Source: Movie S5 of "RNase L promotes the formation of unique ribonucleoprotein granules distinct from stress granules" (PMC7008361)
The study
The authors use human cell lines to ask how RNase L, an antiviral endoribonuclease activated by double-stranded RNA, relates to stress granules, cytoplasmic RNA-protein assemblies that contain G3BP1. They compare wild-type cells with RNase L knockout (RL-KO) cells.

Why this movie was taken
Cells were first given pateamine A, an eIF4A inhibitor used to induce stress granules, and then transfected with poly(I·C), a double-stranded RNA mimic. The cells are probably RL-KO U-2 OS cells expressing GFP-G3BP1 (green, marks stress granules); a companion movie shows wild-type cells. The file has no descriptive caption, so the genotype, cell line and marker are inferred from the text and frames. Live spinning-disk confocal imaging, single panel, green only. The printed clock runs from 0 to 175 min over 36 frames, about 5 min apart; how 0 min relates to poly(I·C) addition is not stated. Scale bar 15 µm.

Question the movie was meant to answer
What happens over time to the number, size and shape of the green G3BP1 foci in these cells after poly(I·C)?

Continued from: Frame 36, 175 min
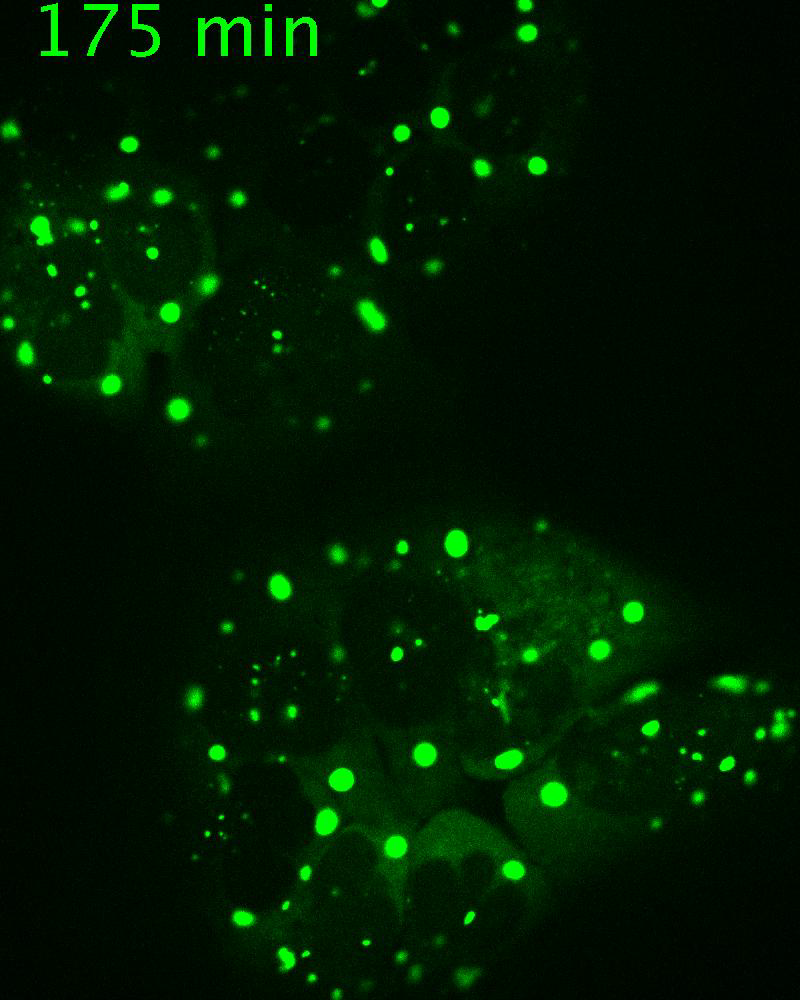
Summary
Pateamine A disables eIF4A and halts translation initiation, and G3BP1 condenses with the released mRNA into stress granules. At 0 min these were already assembled, the largest round and 3–4 µm across. They then behaved as viscous drops. Neighbours met, merged and rounded, within about 5 min early on (25–30 min) and over 10–20 min in some later cases (65–80 min). One pair, at different depths at 80–85 min, joined at 90 and was nearly round by 105 min. Between 115 and 140 min one granule was stretched along a nuclear edge and pinched apart, and its pieces partly re-fused by 165 min. At 175 min large bright granules remained in both clusters.

Double-stranded RNA normally drives OAS enzymes to make 2-5A, which activates RNase L to cut RNA. In the companion movie, presumably wild-type cells on the same clock, granules shrink and diffuse G3BP1 rises from about 75 min, and no focus wider than 2.3 µm is left by 110 min. The granules here do neither, which suggests that their RNA stayed largely intact, as expected in knockout cells. Neither RNA nor poly(I·C) signalling was visible, so that remains inference.

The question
Large G3BP1 granules persisted from 0 to 175 min and mostly stayed round or oval, with transient rods and dumbbells (25, 55, 90 min) and a few irregular bodies late (140, 175 min). Visible foci barely changed in number, 108 at the start and 116 at the end (103–128 in between), although fusion removed individual neighbours. Foci wider than about 2.3 µm went from 35 to 42, and total focus area in the focal plane rose by about 30%, while the haze between granules did not rise and if anything fell slightly. Continued recruitment of G3BP1 would explain this, though one focal plane cannot exclude granules settling into focus. No collective dissolution or conversion to small, uniform bodies occurred.

The movie answers the descriptive question clearly. RNase L's role rests on the contrast with the companion, in which granule area fell from 97 to 30 µm² between 70 and 105 min and only foci under 2 µm remained at the end. In other work, RNase L likewise disassembles preformed stress granules and leaves small G3BP1 bodies (PMC9058542). Confirmed genotypes and evidence of dsRNA signalling in this dish are still needed.

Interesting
1. The granule pulled apart along a nuclear edge (115–140 min) lay in a furrow between two nuclear lobes or overlapping nuclei, so it may have been squeezed there or put under cytoskeletal force. The pinch-off is fairly certain, its cause is not. Imaging microtubules and membranes in 3D, then depolymerising microtubules, would test this.

2. A branched body in the lower cluster grew slowly from a faint string of foci already present early in the movie, was clearly branched by about 140 min and never rounded; a granule nearby, round at 95 min and oval at 140 min, was lobed by 175 min. Local stiffening, confinement or attachment to another structure could explain both, with low confidence. Photobleaching recovery, compared with round granules, would separate stiffening from confinement, and organelle markers would reveal attachments.

3. Tiny foci overlying nuclei persist from 0 to 175 min while larger granules fuse. Similar foci are seen over nuclei in the companion, before and after its large granules dissolve. They may be trapped in thin cytoplasm, continually renewed, or a different G3BP1 assembly. Their presence is clear, but their identity is unknown. Faster z-stacks, with stress-granule and P-body markers and poly(A) RNA staining, would distinguish these.

